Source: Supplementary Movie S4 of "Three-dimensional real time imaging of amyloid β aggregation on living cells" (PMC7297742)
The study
The authors add amyloid β42 (Aβ42), the peptide linked to Alzheimer's disease, to cultured neuron-like cells. They use fluorescent quantum-dot probes to follow the peptide in real time and ask how it and the living cells interact.

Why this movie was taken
It is the time-lapse in which cell shape and Aβ42 are followed together. A PC12 cell (rat adrenal pheochromocytoma line), transiently transfected with EGFP to show its shape (green), is incubated with 16 µM unlabelled Aβ42 and 30 nM QDAβ (red), a quantum dot carrying Aβ40 that is incorporated into Aβ42 fibrils. The medium contains 4.5 ng/ml nerve growth factor, at 37 °C. Single panel; each frame is a maximum-intensity projection of a confocal z-stack (1 µm steps), one every 15 min. The printed clock (hours:minutes) runs from 00:00 to 25:00. Scale bar probably 10 µm (value given for the matching still figure, not for the movie).

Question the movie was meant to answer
Where and when, if at all, does the Aβ42 signal change relative to the cell, and how does the cell's shape behave over the same period?

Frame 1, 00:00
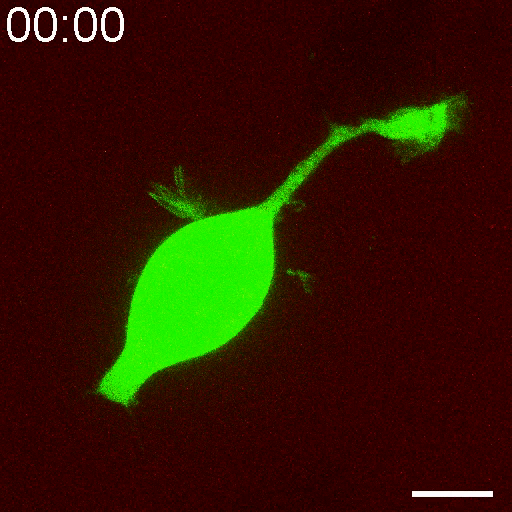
This PC12 cell is alive, well spread and neuron-like, and the Aβ42 around it has not yet visibly aggregated. PC12 cells respond to nerve growth factor through the receptor TrkA, which promotes neurite outgrowth driven by actin at the tip and supported by microtubules along the shaft. Here the EGFP-filled cell has a plump, spindle-shaped body and one neurite of roughly 25–30 µm (if the bar is 10 µm), ending in a broad growth cone with a thin, veil-like edge, probably lamellipodial. A short, blunt process leaves the opposite pole, and thin protrusions fan out from the flank. The small piece beside the body that looks detached may be a filopodium whose connecting stretch is too thin to detect, or membrane left behind.

Aβ42 is soluble as monomers and small oligomers; once nuclei form, fibrils elongate by adding peptide. QDAβ joins these fibrils, so aggregation should turn a diffuse signal into bright local deposits. For now it is nearly even in the medium, and the cell excludes it: the signal over the body is about a fifth weaker than in the medium, so neither uptake nor a coat is detectable. Similar weak shadows, one just beyond the growth cone and one farther off, probably mark untransfected neighbours that also exclude the probe. The experiment asks whether aggregates form on particular parts of the cell, and whether its shape and motility change before, with or after them.

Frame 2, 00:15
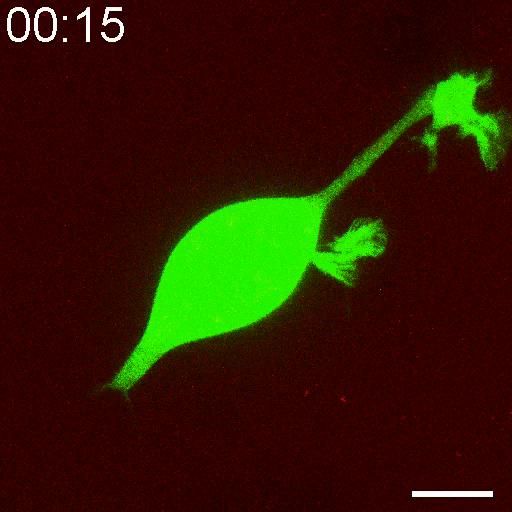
The cell is actively crawling toward its neurite side while Aβ42 remains mostly unaggregated. In 15 minutes the body and growth cone each advance about 5–6 µm, whereas the tip of the rear process hardly moves. That process is therefore drawn out longer and thinner, which argues against stage drift and suggests an adhesion still holding at the rear. The neurite straightens as if under tension, so the growth cone is probably pulling through actomyosin contraction and substrate adhesion.

The growth cone becomes compact and sends out branched lobes. The fan on one flank disappears, and a larger, ribbed, ruffle-like fan appears on the other, probably reflecting rapid local actin turnover. It arises near the earlier detached-looking piece, which favours that piece having been a thin protrusion, without proving it.

A few small QDAβ specks now lie in the medium, away from the cell. They may be early aggregates or quantum-dot clusters. No clear enrichment appears on the cell, so this motility precedes visible deposition.

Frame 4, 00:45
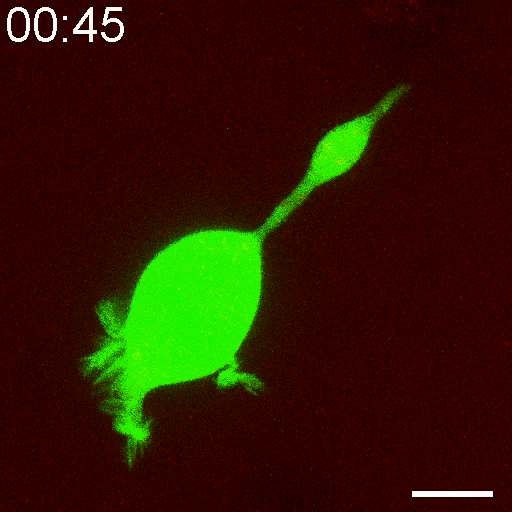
The PC12 cell has reversed its polarity: the former rear is now the leading edge, and the neurite is being drawn in, so the earlier advance was only an excursion. By 00:30 the rear process has opened into ruffled lobes while the growth cone has lost most of its own. The body then follows faster, moving 2–3 µm in the first 15 minutes and 5–6 µm in the next, as new fans spread around the former rear. Actin assembly has probably shifted to this pole, perhaps through a redistribution of Rac activity.

The growth cone retreats about 15 µm, so the shaft between it and the body roughly halves. It rounds into a spindle-shaped swelling with a thin distal tail, suggesting that cytoplasm is pulled back by actomyosin while the tip still adheres.

QDAβ now begins to collect in this cell. Points gather in the growth cone by 00:30 and fill its swelling by 00:45, when the neurite is about 13% brighter than the medium; a weaker group forms at the former rear, while the mid-body still excludes the probe. Binding or endocytosis near the process ends would fit; hippocampal neurons take up Aβ42 oligomers rapidly by a dynamin-dependent route (PMC7658065). The specks in the medium do not stay in place, so they were probably floating clusters. Uptake and retraction therefore overlap in time, and neither can be named the cause.

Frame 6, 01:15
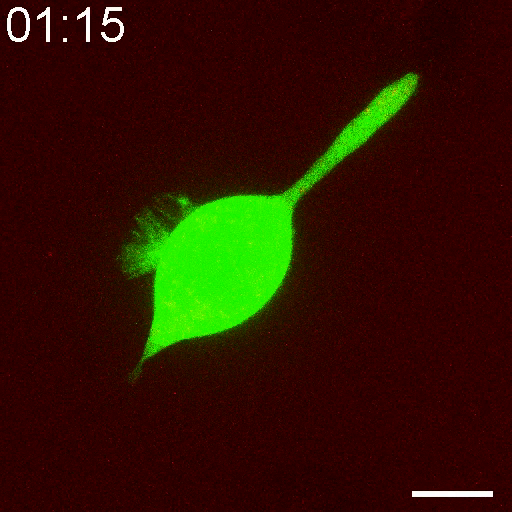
The PC12 cell has switched direction again, so the polarity reversal described at 00:45 was itself temporary: the cell is shuttling along its long axis, with neither pole stably dominant. The lobes at the former rear collapse by 01:00 into a blunt stub, then a thin tail, so that pole has probably lost its actin-driven protrusion and is being drawn in. The body moves about 3–4 µm per 15 minutes toward the neurite. One fan survives on the flank and shifts toward the neurite side, so protrusive activity has not stopped.

The neurite swelling first moves outward about 8 µm as the shaft thins, then spreads into a club-shaped process while the tip pulls back 3–4 µm. Tip and body thus converge in the second step, which drift cannot explain; contraction along the neurite probably can.

QDAβ keeps building up at both ends of this cell. A cluster forms in the former-rear pole at 01:00, and by 01:15 that pole and the neurite are each about 15% brighter than the medium, while the mid-body remains dimmer. Endosomes gathering away from a nucleus would fit, though surface-bound peptide is not excluded. Specks still come and go in the medium, so visible Aβ42 accumulates on or in the cell before any lasting deposit forms outside it.

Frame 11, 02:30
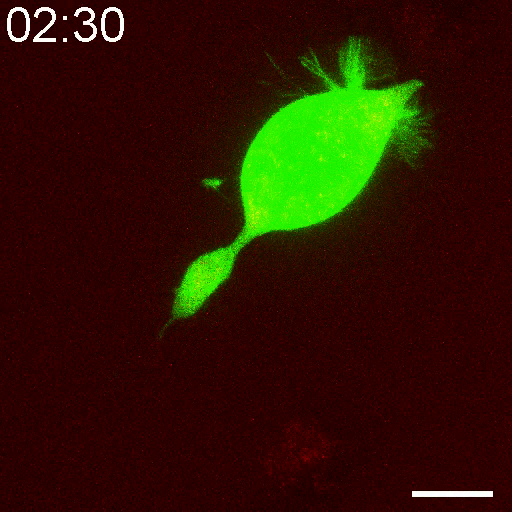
The PC12 cell moves its body into its own neurite, resembling the somal translocation of migrating neurons. Until 02:15 the body advances slowly while both poles compete: the tail at the former rear regrows into a ruffle-tipped process by 01:45, then thins again, and the growth cone repeatedly opens and folds its veils. In the next 15 minutes the body jumps about 13 µm. The neurite tip and rear tip barely move, so the shaft ahead is absorbed and a trailing process with a swelling is drawn out behind. Both tips were probably anchored while actomyosin drove the body forward. The fragment beside the body lies where the flank fan stood, suggesting left-behind membrane or a thinly tethered protrusion.

QDAβ strengthens in this cell: its former-rear pole is about 60% brighter than the medium by 02:15. After the jump both poles and the trailing swelling are labelled, while the mid-body stays near the medium's level, as a nucleus displacing endosomes would do; uptake remains unproven. A hazy, cell-sized patch also appears by 01:45 where one of the weak shadows lay, and a fainter one appears where the other lay beyond the neurite tip. Untransfected neighbours that first excluded the probe are therefore probably taking it up or binding it too.

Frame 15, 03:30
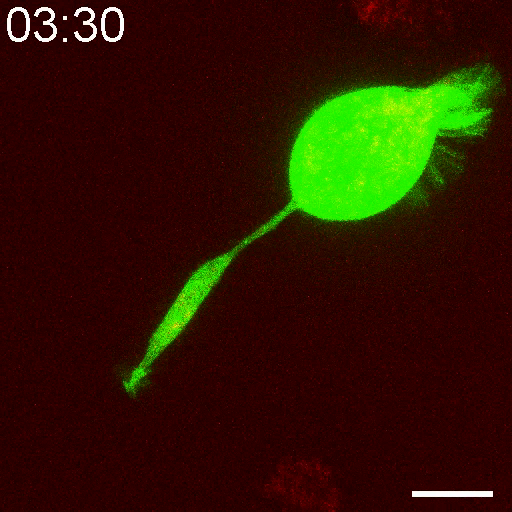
The PC12 cell is lengthening at both ends at once. Until 03:15 the body makes little net progress while fans open and collapse at its leading pole and on its flank, as if actin assembly is still choosing a site. In the next 15 minutes broad ruffled lobes dominate the leading pole and the flank fan shrinks to faint threads. The body moves about 5 µm that way, while the trailing tip extends about 6 µm in the opposite direction and opens a small growth cone. Stage drift cannot explain this. The trailing process is therefore regrowing as well as being stretched, its swelling probably drawn into a spindle as cytoplasm redistributes. The detached-looking fragment is gone by 02:45, so it remains unexplained.

QDAβ still forms no sheath on this cell. Its points over the body and trailing swelling are clearer, especially behind the leading lobes; bound or endocytosed peptide would fit, but the projection cannot separate them. The two distant patches persist, shift and change shape, and the one beyond the leading pole brightens, making untransfected, Aβ-bearing cells likelier than fixed deposits.

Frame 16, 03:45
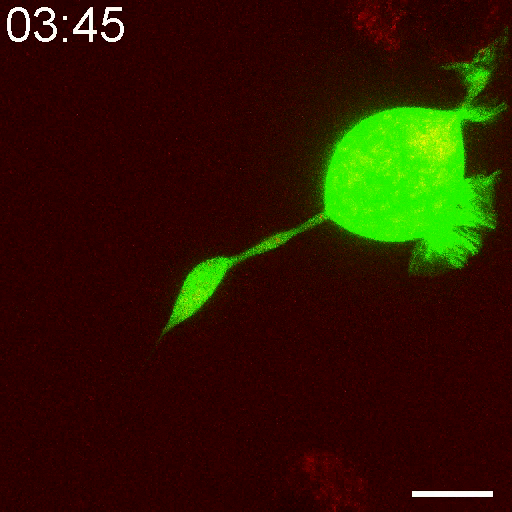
The PC12 cell now splits its front in two and turns toward its flank, so the pole that led at 03:30 no longer dominates. Its broad lobes narrow into a thin, branched, growth-cone-like process reaching about 4–5 µm farther, while the flank's faint threads give way to a large, ribbed fan. The body rounds up and moves about 5 µm, largely toward this fan. Actin assembly has probably shifted there, with the two protrusions pulling on the body between them.

The trailing growth cone collapses and its tip withdraws about 7 µm, so the regrowth at 03:30 was brief. The swelling stays nearly in place but becomes shorter and plumper, while the shaft joining it to the body lengthens by about 3 µm: distal retraction and proximal stretching together.

QDAβ over the body gathers more distinctly behind the new leading process, and a point sits in a small shaft varicosity. Endosomal clustering and transport would fit, but surface-bound peptide would too. No sheath forms; the distant patches keep changing shape.

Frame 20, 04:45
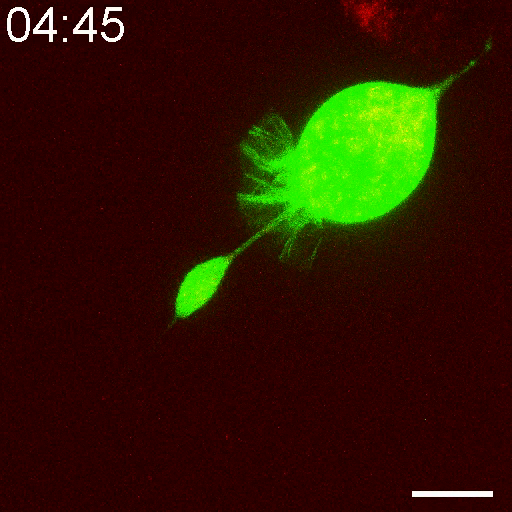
The PC12 cell reverses its front again: protrusion passes from the leading pole to the base of the trailing process. At 04:00 the body moves about 4–5 µm forward while the leading process thins to a thread. By 04:15 that process has rebuilt as a thick, ruffle-tipped arm, while the body slips back about 6–7 µm and the trailing growth cone reopens, so both ends are briefly active. The leading arm then collapses to a beaded thread, and a large ribbed fan spreads around the trailing base. The body is drawn that way, shortening the shaft, and the trailing tip retracts about 5 µm into a compact swelling. Local Rac-driven actin assembly competing with contraction would fit.

QDAβ extends into the rebuilt arm at 04:15, consistent with peptide carried in moving cytoplasm or membrane. As the arm collapses the signal stays concentrated in the body behind that pole, at about 2.5 times the medium's brightness against about 1.5 times at mid-body, although protrusion has moved to the other end. The labelled compartment therefore does not follow the front at once. No sheath forms. The far patch behind the cell shifts independently and leaves view by 04:30, favouring a mobile, Aβ-bearing cell, while the other stays and looks more compact.

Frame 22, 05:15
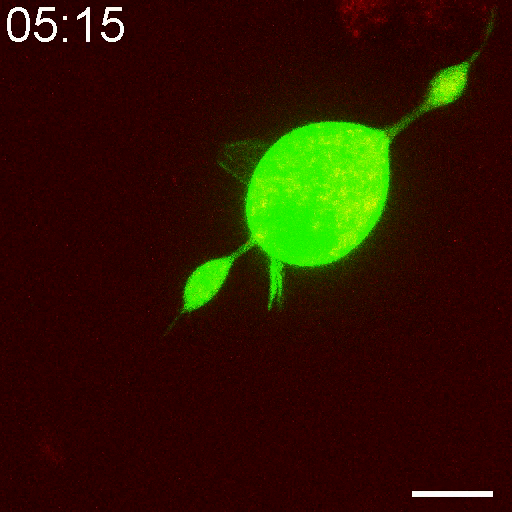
The PC12 cell again slides its body into its old trailing process, then loses most of its protrusive drive. By 05:00 the body moves about 4–5 µm, the process thickens and its tip extends about 4 µm, while the ribbed fan resolves into two flanking its base. By 05:15 the body has moved another 3–4 µm, but one fan is a faint veil, the other a narrow bundle of spikes, and the process is again a compact swelling on a short, thin shaft. Actin assembly has probably waned while contraction or residual tension continues.

The opposite thread lengthens as the body leaves and develops a growing swelling with QDAβ points, so cytoplasm and possibly peptide-bearing endosomes enter or remain there. Over the body, the points leave a smooth zone near the leading side. If this is the nucleus, internalised peptide becomes likelier, but the projection cannot prove it.

No sheath forms. The patch near the thread spreads into a dimmer granular area, again fitting an untransfected cell better than a fixed deposit; another faint patch appears far away.

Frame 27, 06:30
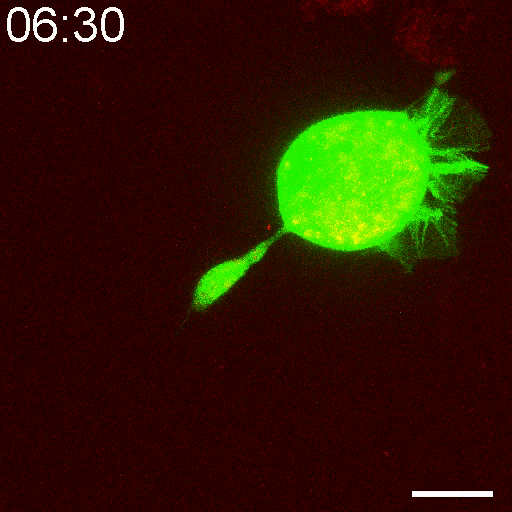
The PC12 cell has swung its front back to the pole that was a thread at 05:15, so the weak protrusion there was a pause before another reversal, not a lasting loss of drive. By 05:30 the old flank fans are gone and a ribbed fan opens beside the thread's base. By 05:45 the thread's distal tip has withdrawn about 10 µm. Its swelling then shrinks to a small bead, while fans merge into a broad, veil-like lamella around that pole. Actin assembly has probably outcompeted the single process. The body wavers before netting about 4–5 µm forward; the opposite swelling stays nearly fixed and lengthens, suggesting a rear anchor.

Over the body, QDAβ points become more distinct by 06:30, mostly outside a smooth zone now toward the rear. That supports a nucleus surrounded by endosomes, without excluding surface binding. A bright clump passes through the medium at 05:30–05:45, probably a floating aggregate. The nearby patch resolves into two, one just beyond the lamella, perhaps two untransfected cells. No sheath forms.

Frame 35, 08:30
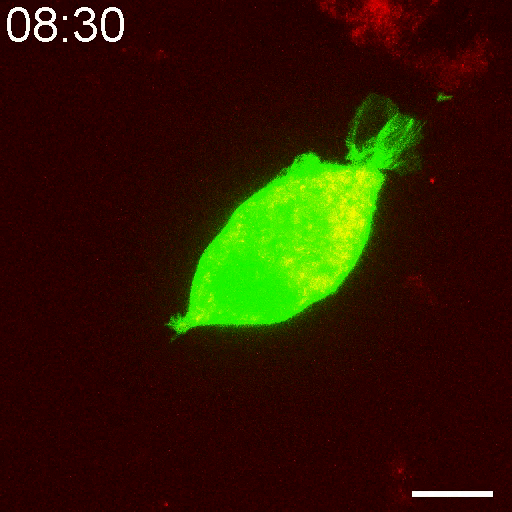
The PC12 cell reverses again and slides its body into the opposite process in one large step, the second such translocation of the movie. Until 07:45 its protrusions stay unsettled: the lamella breaks into smaller fans, a beaded process rebuilds into a forked, ruffled arm at 07:30, then shortens as a ribbed fan reopens. The body lunges about 5 µm toward this ruffled pole at 08:00, but by 08:15 the protrusions have collapsed to a stub and the body has elongated along the axis. Within 15 minutes it moves about 11–12 µm the other way, absorbing the swelling and shaft, while the tip ahead extends only 3–4 µm. Stored actomyosin tension pulling against an anchored tip would fit. A fan reopens at the abandoned pole, and a fragment remains beyond it, probably severed or thinly tethered membrane.

QDAβ brightens markedly in the two neighbouring patches, indicating more bound or internalised peptide, probably in untransfected cells. Over this cell the brightest puncta multiply and crowd toward the abandoned pole, at about three times the medium's brightness, while the smooth zone on the other side stays near the medium's level. It keeps to the same side through reversals, strengthening the nucleus-and-endosomes reading. Still no sheath forms, and motility persists.

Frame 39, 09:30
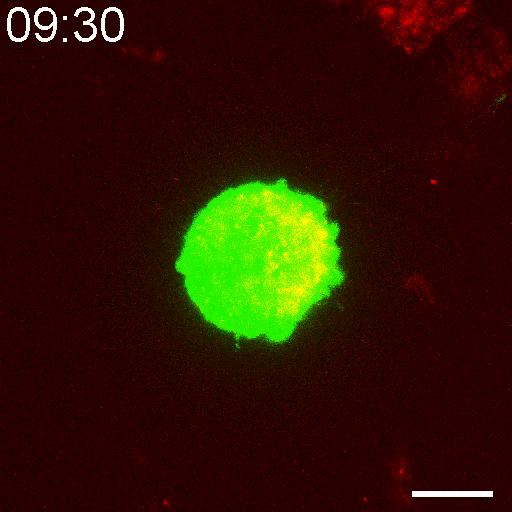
The PC12 cell stops shuttling and rounds up, losing both poles instead of exchanging one front for the other. The leading process shrinks to a stub by 09:00, while the opposite fan splits, narrows to one veil by 09:15 and is gone by 09:30. The body shortens from about 31 to 20 µm and broadens, so cortical actomyosin is probably contracting as adhesions release. Small, blunt bumps around the edge could be blebs or collapsed ruffles. Mitotic rounding would fit this smooth, one-hour sequence, but toxic detachment or transient contraction would too; division or respreading would tell them apart.

QDAβ gathers in a crescent on the former fan side, and the smooth zone becomes less distinct. The taller cell projects overlapping layers, so this may be rearrangement, not new uptake. No sheath accompanies the rounding. The nearest patch spreads and dims while its neighbour becomes clumpier. The fragment moves about 7 µm away after 09:15, yet a very faint thread points to it from the body at 09:30, so it is probably still tethered by a retraction fibre.

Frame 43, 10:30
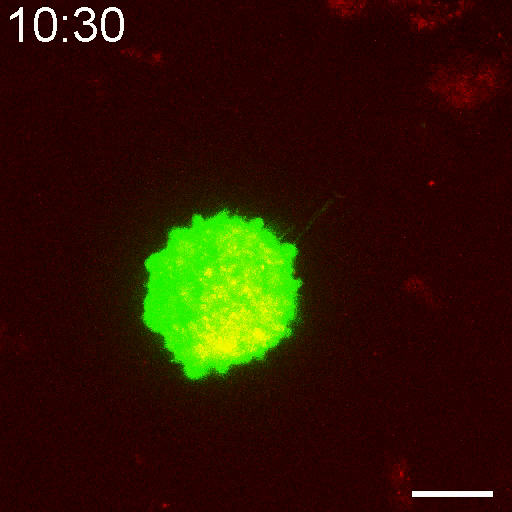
The PC12 cell stays rounded but is not quiescent: its cortex keeps testing new protrusions without sustaining a front. It remains about 20 µm wide and shifts back and forth, netting about 6 µm. The edge is knobbly at 09:45. At 10:00 it is smooth, with a small tuft near the old front and a ribbed fan about 5 µm long on the flank; by 10:15 the flank fan is gone and the tuft site has opened a fan of similar reach, and at 10:30 bumps ring the cell again. Cortical contraction probably overrides brief actin assembly. Retained EGFP argues against membrane rupture. Such fans and no division in this hour weaken mitotic rounding without excluding it.

A thread runs out to the old fragment at 09:45, clearest then, as a retraction fibre would; it fades as the fragment leaves view.

The QDAβ crescent shifts partway around the cell and condenses by 10:30, suggesting cell rotation or endosome regrouping more than clear new uptake. No sheath forms. The large patches move and reshape like untransfected cells, whereas smaller deposits hold position, probably as aggregates on the substrate.

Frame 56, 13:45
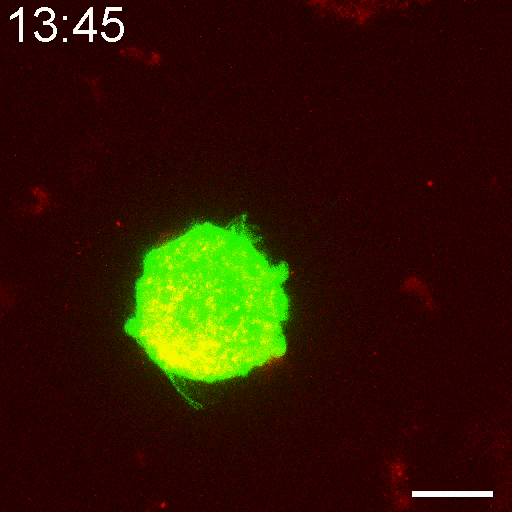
The PC12 cell stays contracted and loosely polarised, repeatedly building a large front but not keeping it. At 11:00 a ruffled fan reaches roughly 8 µm beyond the body; by 11:30 it is gone and bumps ring the cell. At 11:45 the opposite side opens a broad, ribbed lamella at least 9 µm long while the rest of the edge becomes smooth, yet by 12:00 it has collapsed into round lobes, probably blebs. Another fan opens and closes around 13:30. Actin assembly can thus still spread membrane within 15 minutes, but adhesion or cortical tension probably stops it holding. The body remains about 19–20 µm wide and nets only about 2 µm. More than four hours rounded without division makes ordinary mitosis unlikely; mitotic arrest, weakened adhesion or Aβ stress remain possible. Retained EGFP argues against lysis.

The QDAβ crescent faces the fan at 11:00 and, having swept most of the way around, faces the lamella at 11:45; it then turns steadily back by about half a turn and no longer matches the 13:30 fan. Whole-cell rotation or endosome regrouping would fit.

A faint QDAβ deposit appears beside the cell at 11:00 and persists against its margin, with another trace opposite by 13:45. These may be the first aggregates touching this cell, but they follow rounding and form no sheath. Substrate deposits persist, and new ones appear, while most of the large, mobile patches leave view.

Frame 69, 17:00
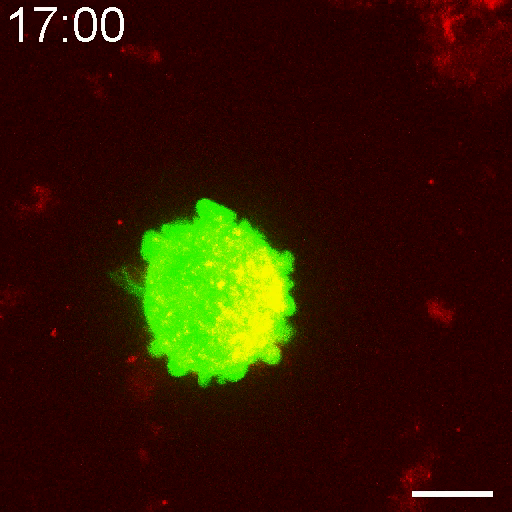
The PC12 cell remains rounded, with a restless cortex that cannot establish a front. Blunt bumps ring its edge, while ruffled fans appear at 14:00, 14:45, 15:30 and 16:15, on different sides, then vanish; only a small tuft remains at 17:00. Actin assembly still works, but cortical tension or weak adhesion probably stops protrusions from pulling. The centre nets only 1–2 µm, and retained EGFP still argues against lysis.

A QDAβ-loaded cell without detectable EGFP enters view at 15:15 and has mostly withdrawn by 15:30. Its puncta surround a dark, nucleus-like zone, the same arrangement as in this cell, which strongly supports peptide uptake by untransfected neighbours. It overlies a substrate deposit, which afterwards is more compact and lies 3–4 µm away, so passing cells can drag or remodel deposits.

The QDAβ crescent travels roughly halfway around the cell by 15:30, then partly back, while the deposit at the cell's margin stays in place. The two are therefore not moving together; rotation over a substrate-bound deposit or endosome regrouping would fit. The signal over the body peaks near 16:30, at about 3.5 times the medium, then falls again, so reorientation contributes besides any accumulation. The trace on the opposite margin thins, with a brief haze at 15:30. No sheath forms, although a diffuse patch appears beside another margin by 16:45–17:00.

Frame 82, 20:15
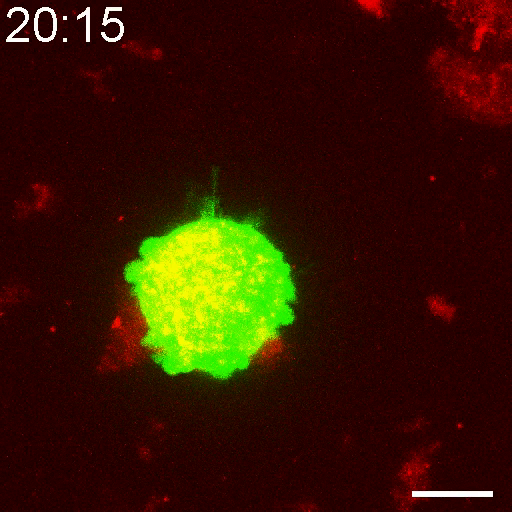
Aβ42 is now accumulating beside this cell, at two sites on its margin. The small deposit on one side persists, while the diffuse patch on the other side nearly fades at 17:15, then brightens steeply from 17:30 to 18:30 into a broad, hazy wedge and thereafter levels off. A bright knot in the wedge moves about 4–5 µm along the margin while distant deposits stay put. The wedge is therefore probably linked to the cell, with fibrils growing there or gathered by membrane and protrusions. Still, this follows rounding by about eight hours and makes no complete sheath.

Another punctate, QDAβ-loaded cell without EGFP passes near the field's edge from 17:30 to about 18:15, so labelled neighbours remain mobile while this cell does not.

The cell keeps its rounded, bleb-like edge and nets only about 1 µm. A fan at 19:00, fine tufts and a thread about 6 µm long by 20:15 show that actin assembly and membrane integrity persist.

The QDAβ crescent swings to the opposite side by 19:45 while both deposits remain, again fitting rotation or endosome regrouping. By 20:15 it covers more of the body, perhaps from further uptake, though reorientation could contribute.

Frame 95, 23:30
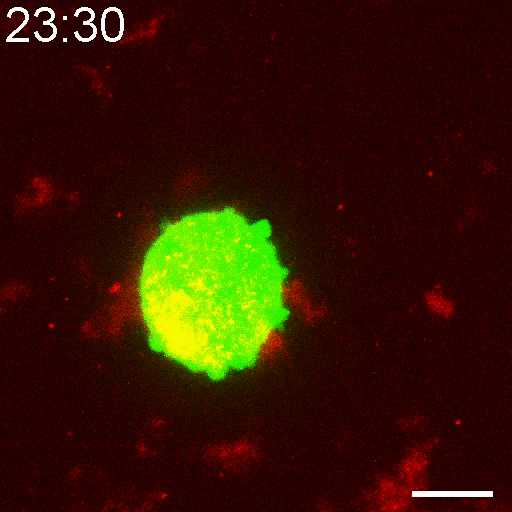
Aβ42 is building up at more places around this still-rounded cell. A loose haze drifts near the cell from 21:15, touching its margin at 21:45. Between 22:00 and 22:15 a third deposit arrives abruptly on the flank opposite the wedge, growing to about 5 µm by 23:30, and a fainter haze develops beyond another margin. Such sudden arrival favours capture of floating aggregate over slow local growth, though the deposit brightens modestly afterwards. The older margin deposits persist. These look like the beginnings of a patchy surround, not yet a continuous sheath.

The internal QDAβ crescent swings until about 21:15, then holds one side of the cell. If it reports whole-cell rotation, turning has stopped; deposits anchoring the cell would fit, as aggregates are reported to anchor endothelial cells to their substrate (PMC8685982). The wedge's bright knot moves about 4–5 µm along the margin, mostly from 22:00 to 23:00, while the crescent stays still, so rotation does not explain its movement; local membrane traction or a push could. The mean body signal changes little, suggesting a plateau in uptake.

The long thread is gone by 20:45, and only bumps and brief wisps follow. Cortical activity and retained EGFP suggest a living but non-migrating cell, while a large, QDAβ-rich, probably untransfected cell still moves past.

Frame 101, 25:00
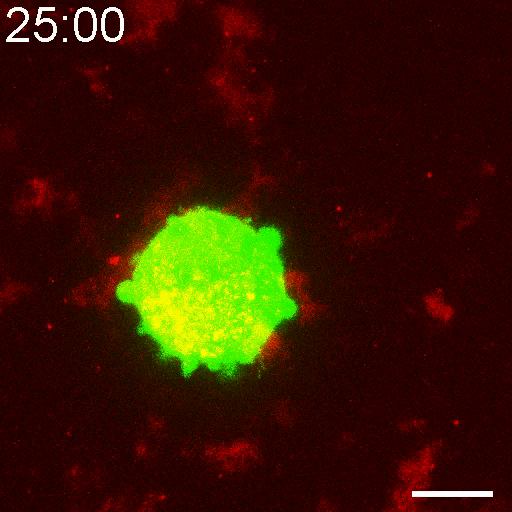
The PC12 cell ends the movie rounded and still living, with Aβ42 gathered in patches around it rather than in a closed sheath. Its cortex cycles rather than shutting down: round, bleb-like lobes ring it until 24:15, the edge smooths by 24:30 with one wispy tuft, and lobes return by 25:00. Cortical contraction and bleb healing would fit, and retained EGFP still argues against lysis.

The deposits opposite the wedge stay put, while the QDAβ haze along the far margin strengthens about threefold. The wedge's knot moves about 3 µm along the edge, with a backward step at 24:15. The internal crescent keeps its side and only broadens, so the knot's movement does not need cell rotation; local membrane flow could move it.

From 24:00 loose QDAβ clouds and strands extend from the field's edge toward the cell, reaching its margin by 25:00. They change shape between frames and show neither a cell-like outline nor the punctate filling of labelled neighbours, so they are more likely a loose extracellular aggregate web, like the one that spreads around PC12 cells in the authors' companion movie, than another cell. Across the movie, rounding preceded visible margin deposits, so these did not start it; soluble oligomers remain untested.

